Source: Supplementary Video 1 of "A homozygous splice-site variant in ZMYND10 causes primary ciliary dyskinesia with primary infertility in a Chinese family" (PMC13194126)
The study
The authors examine a 34-year-old woman with chronic airway disease who is homozygous for a splice-site variant in ZMYND10 (c.511-1G>A). They study her airway cells by video microscopy, electron microscopy, immunofluorescence and RNA and protein assays, alongside a healthy control.

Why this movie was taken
It is the patient half of a patient/control pair of high-speed recordings; the control is a separate file. Nasal brush biopsy strips of ciliated epithelium were suspended in Medium 199 and filmed at room temperature on an upright microscope with a 40x objective and a scientific CMOS camera at 50 frames per second. One greyscale panel, no fluorescent marker mentioned. About half of the file's frames are duplicates; playback speed relative to real time is not stated, and no clock or scale bar is visible in the frames shown.

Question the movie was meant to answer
Do the cilia on these epithelial cells move, and if so, how and where along the edge?

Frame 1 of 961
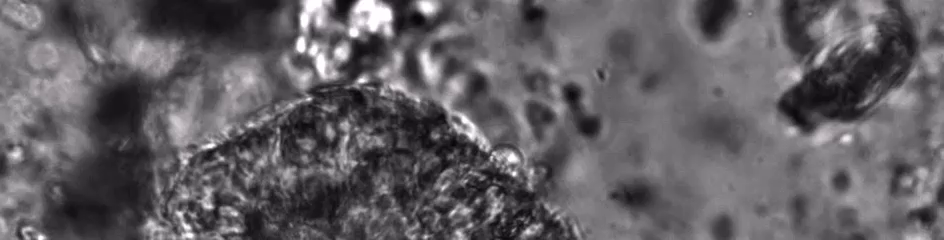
The system is a strip of nasal airway epithelium, brushed from the patient and suspended in medium. In such tissue, multiciliated cells carry a couple of hundred motile cilia each on their apical surface, and dynein arms on the axoneme's outer doublets use ATP to slide the microtubules. Sliding becomes bending, and neighbouring cilia coordinate their strokes to move mucus. ZMYND10 does not sit in the axoneme. From other work, it acts in the cytoplasm with chaperones to fold and assemble dynein arms before they enter the cilium. Mice without it grow cilia of normal number and length that lack both outer and inner arms and fail to move (PMC6044906). The recording tests whether this patient's cilia can still generate force. Normal beating, several cycles per second even at room temperature, would be resolved at 50 frames per second.

Here the large fragment presents a domed, densely cellular sheet whose thin, bright rim faces the medium and is probably the apical border. Stretches of that rim, on both slopes, carry a short bristly fringe that may be cilia, although single shafts are not clearly resolved. A round, clear body on its shoulder is probably a membrane bleb or a cell being shed. The smaller, dark fragment in the close-up is folded and streaked along its sides, perhaps by cilia. One frame cannot show whether anything beats.

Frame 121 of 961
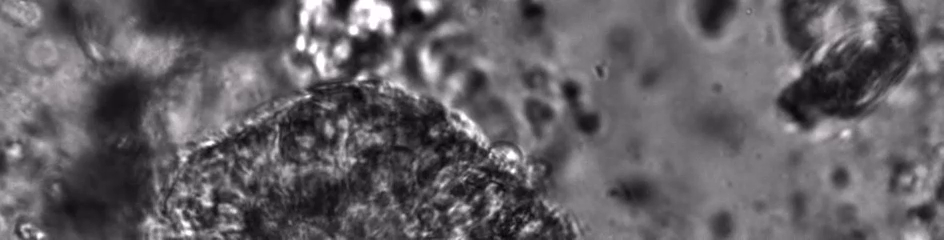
The epithelium does no detectable ciliary work over this interval. The bristly fringe and rim of the large fragment hold still exposure after exposure, the streaks along the small fragment do not oscillate, and the bleb on the shoulder stays attached without rocking. The whole preparation does creep slowly in one direction, by about a twelfth of the bleb's width for the large fragment. Debris in the open medium creeps slightly faster than either fragment, the opposite of ciliary flow, which should be strongest beside the beating border. The creep is therefore probably drift of the medium or chamber, and no streaming or swirling rides on it.

This is what dynein-depleted axonemes would probably look like, since without arms ATP cannot be turned into microtubule sliding. It is not proof: the rim may carry few cilia, and cells damaged by brushing can also stop beating. Twitches too small to shift the rim's fine detail could also go undetected. The faint change in texture inside the large fragment is gradual, so it is probably slow refocusing or tilt, not ciliary activity.

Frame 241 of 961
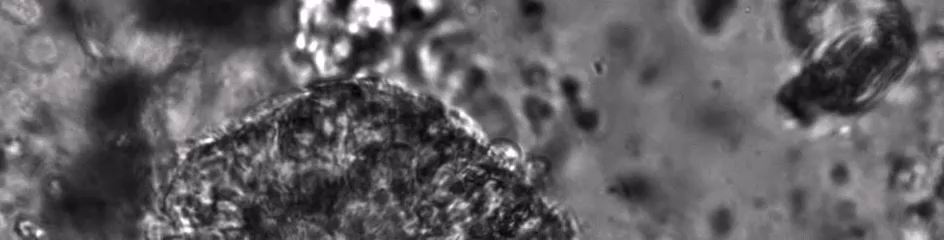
The epithelium still shows no active movement. The small fragment makes the new point: a loose piece with beating cilia often spins or swims, because its strokes push against the fluid. This one only drifts and turns by less than half a degree, smoothly and without jerks, while the streaks along its flanks shift slightly in appearance. So slow and even a turn fits passive rolling better than propulsion. Lack of faster rotation is weaker evidence if the fragment is stuck to glass or mucus, or if those streaks are folds rather than cilia.

The slow creep of the preparation continues at the same rate. The small fragment moves a little farther than the large one, and debris between them moves farther still, so this is not a simple shift of the stage. A sluggish, uneven drift of the medium would do it, whereas ciliary flow would move particles fastest near the beating border. The large fragment's rim keeps its outline, with the bleb still attached.

The lack of visible work is therefore sustained, as expected if axonemes lack force-generating dynein arms. It still cannot separate that defect from injured or sparsely ciliated cells, and very small strokes could be missed.

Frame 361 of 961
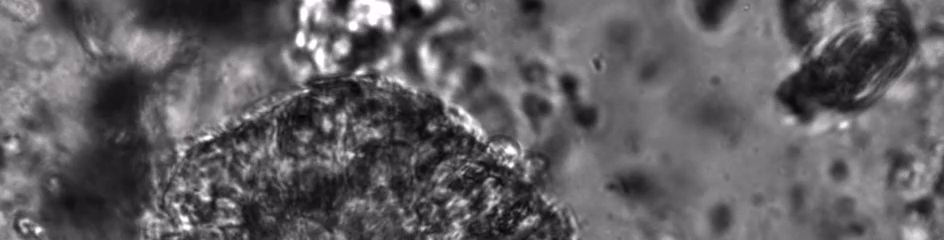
The epithelium again shows no visible ciliary work. Followed from one exposure to the next, the bristles on the large fragment's rim and the streaks along the small fragment's flanks neither bend back and forth nor flicker, and the attached bleb holds its shape. The creep of tissue and debris goes on at an unchanged rate, so it is still drift rather than ciliary flow.

At 50 exposures per second, a cilium beating several times a second would be caught at several points of each stroke, so a beat hidden between exposures is unlikely. Neighbouring beating cilia are also normally out of step, as in metachronal waves, and would make an active border shimmer; this border does not. If the bristles are cilia, their fixed shape fits axonemes that are built but not bending, as expected without dynein arms. Surface folds would look the same, and very small twitches or injury remain possible.

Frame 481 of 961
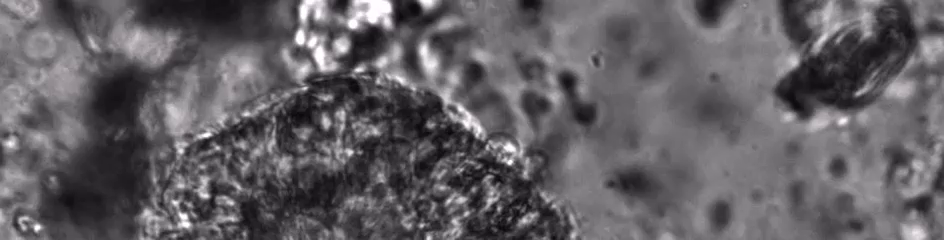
The epithelium stays mechanically quiet through the midpoint of the recording. The large fragment keeps its rim, fringe and attached bleb, and the small fragment goes on turning very slowly as it drifts, without any jerk or oscillation in its streaks.

The added value is in what a partial defect would look like. A splice-site variant can leave some correctly spliced transcript, and a little working ZMYND10 could let some cilia receive dynein arms. In mice, a mild Zmynd10 allele still allows metachronal beating that drives fluid, whereas a null allele leaves tufts of still cilia with no flow (PMC6044906). Partial function here would probably give patches of slow, stiff or intermittent beating, with local stirring beside them. No such patch appears along either fragment, and none starts up during this interval. If the borders are ciliated, this fits a severe loss of arm assembly better than a mild one, but it cannot measure residual protein. Minute twitching, sparse ciliation or brushing injury are still possible.

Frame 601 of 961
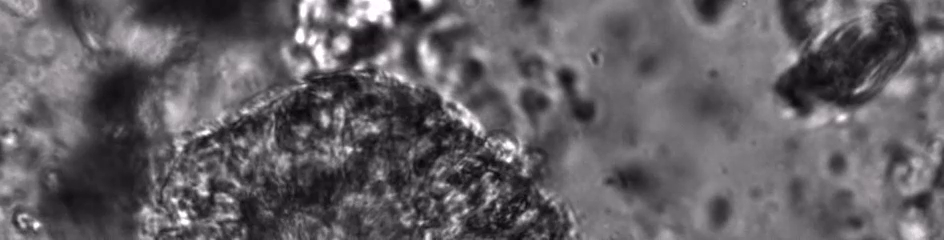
The epithelium did not start to work: neither fragment begins to beat, the bleb stays seated on the large fragment's shoulder, and the small fragment keeps up only its slow, even turn.

The cells lying just beyond the crest of the large fragment are a useful local test. Beating cilia would be expected to jostle or sweep away loose material this close. The bright cluster instead moves smoothly in the general drift and lags a little behind the tissue, so that the crest slides slowly beneath it while its internal arrangement holds. A steady lag without jostling suggests that mucus holds the cluster back, or that it lies at another depth where the medium moves more slowly, as its blur suggests. The test is weaker for the same reasons.

If the rim is ciliated, this stillness fits axonemes lacking the dynein arms that ZMYND10 helps assemble. In the airway, such cilia could not carry mucus, leaving cough and airflow to clear it, consistent with this patient's chronic disease. Brushing injury, sparse cilia and minute twitching remain alternatives.

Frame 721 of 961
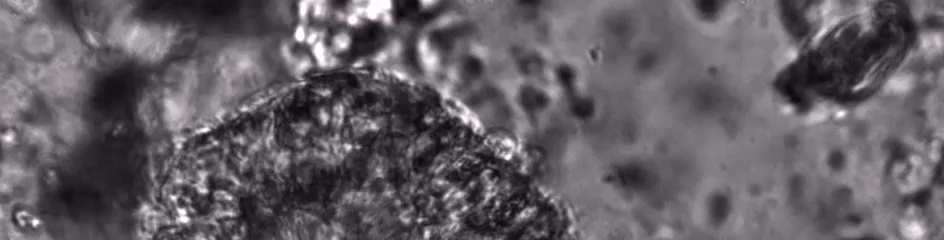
The epithelium shows no ciliary change. Both fragments keep their borders free of oscillation, and the loose cells and debris take part only in the slow general drift, with no swirl or stream beside either border.

What this adds concerns the type of defect. In other forms of primary ciliary dyskinesia, radial spoke and central pair faults can leave circular or uncoordinated beating, and CCDC39 or CCDC40 variants leave stiff, shallow strokes (PMC10527713). None of these residual movements is visible here. Stillness is typical of combined loss of outer and inner arms, the pattern expected when ZMYND10 fails in the cytoplasm, but it does not single that pattern out, because outer-arm variants such as those in DNAH5 also leave most cilia immotile or with little residual movement (PMC10527713). Motion alone therefore cannot say which arms are missing: they must be checked by electron microscopy and immunofluorescence. Injury, sparse cilia or minute twitching remain possible.

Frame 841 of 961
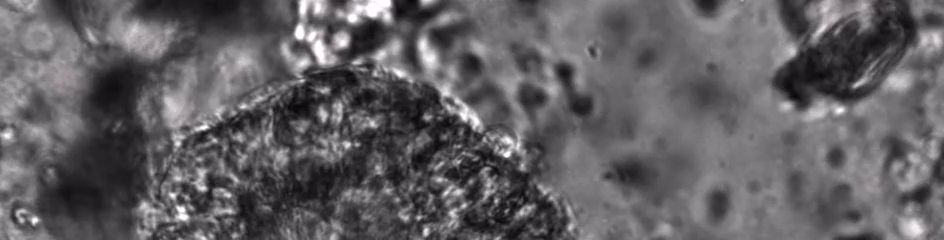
The epithelium again shows no ciliary work. Both borders are free of oscillation, and the small fragment's displacement is slow, even and in the same direction as the surrounding debris, which moves slightly faster, so it is being carried rather than swimming.

The tissue also shows no progressive breakdown. The bleb on the large fragment neither grows nor detaches, and no new blebs appear. Its outline does look softer than earlier, but its width is unchanged, so a slow shift of focus or tilt is more likely than shrinkage or rupture. The stillness is therefore not a beat fading as cells visibly deteriorate during this interval, although injury before filming remains possible: brushing itself damages epithelium, and abnormal beating from that cause is seen even in healthy people (PMC3934921). If the borders are ciliated, a standing failure to build dynein arms remains the probable explanation, with minute twitching still not excluded.

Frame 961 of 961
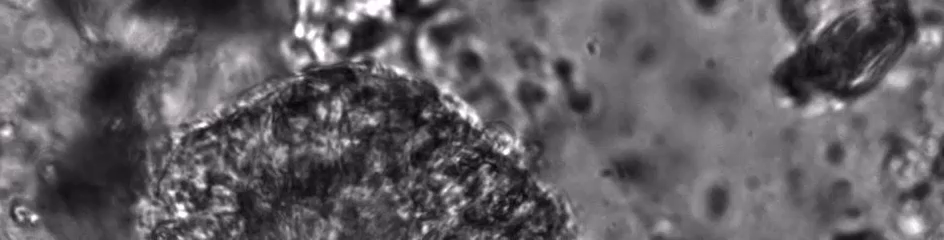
The epithelium ends the recording as it began, without visible beating or ciliary fluid transport. The bristles on the large fragment's rim have held their pattern from start to finish, the bleb stays seated, and the small fragment completes a slow, steady turn of about three degrees as it drifts.

If the distinct frames are consecutive exposures, the movie covers roughly ten seconds, long enough for normal airway cilia to beat dozens of times. In that time the large fragment creeps about two thirds of the bleb's width, at a constant rate and with almost no rotation. Debris in the open medium goes farther, so tissue and particles are carried by a slow background drift rather than by strokes at these borders.

Fresh samples from people with primary ciliary dyskinesia often mix still cilia with twitching ones (PMC3934921), yet no twitching stands out here. The link to failed cytoplasmic assembly of both arms rests on the ZMYND10 genotype and needs electron microscopy and immunofluorescence. Because single cilia are barely resolved, the movie shows lack of visible beating and transport more firmly than complete immotility or its cause.

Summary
Multiciliated airway cells normally move mucus when dynein arms slide axonemal microtubules and neighbouring cilia coordinate the resulting strokes. From other work, ZMYND10 helps assemble those arms in the cytoplasm before they enter the cilium, and mice without it have still cilia lacking both arms (PMC6044906). From frame 1 to 961, about ten seconds if half the frames are duplicates, neither patient fragment beats, swims or drives local flow. The short bristly fringe on the large fragment's rim, which may be cilia, holds its pattern throughout.

What does move is passive. The large fragment creeps steadily by about two thirds of the bleb's width without rotating. The small fragment goes slightly farther and turns slowly by about three degrees, and debris in the open medium goes farther still, while the bright cluster above the crest lags behind. Drift that is steady, shared in direction and faster away from the borders fits uneven movement of the medium, not ciliary flow. Failed dynein assembly is consistent with the quiet tissue, but it is inferred from the genotype.

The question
Answered for visible motion, and only partly for its cause. After drift is removed, no beat rhythm appears at either border from one distinct exposure to the next, and no stretch of edge stands out, so there is no stroke pattern to describe. The same analysis detects a shift of about a hundredth of the bleb's width when it is added artificially as a steady beat, and one about twice that when added as a brief local twitch on the large rim. In the healthy control it shows repeated beating along the whole visible fringe, with signal more than ten times larger. Beating comparable to the control is therefore excluded on these two fragments. Smaller twitches, or cilia out of the plane of focus, are not. The patient's fringe also looks thinner than the control's, although the magnifications may differ, so sparse or damaged ciliation remains possible. Brushing injury is not excluded by a control from another person; reanalysis after culture would help.

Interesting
First, the small fragment's streaks change pattern between frames 1 and 481 and continue to change to the end. The change is gradual and one-way, with no oscillation, and goes with the fragment's slow turn. They are therefore probably folds, or still cilia, seen at a changing tilt or focus rather than cilia moving weakly; confidence is moderate. Acetylated tubulin staining would show which.

Second, the clear bleb on the large fragment softens steadily from frame 1 to 961, its edge losing nearly half its contrast, while its width does not shrink. A local change of focus or tilt is likely; slight swelling of an injured cell is possible. A focal series with a viability dye would test it, and would show whether injury contributes to stillness.

Third, many loose cells and bright granular clusters surround the epithelium, and the cluster above the crest drifts less than its neighbours, as if held by mucus or lying in slower fluid. They could be cells shed by brushing, or inflammatory cells and mucus retained in an airway that clears poorly. Confidence is low, because sampling alone could produce them. Differential cell counts, mucin staining and comparison with control brushings would help.

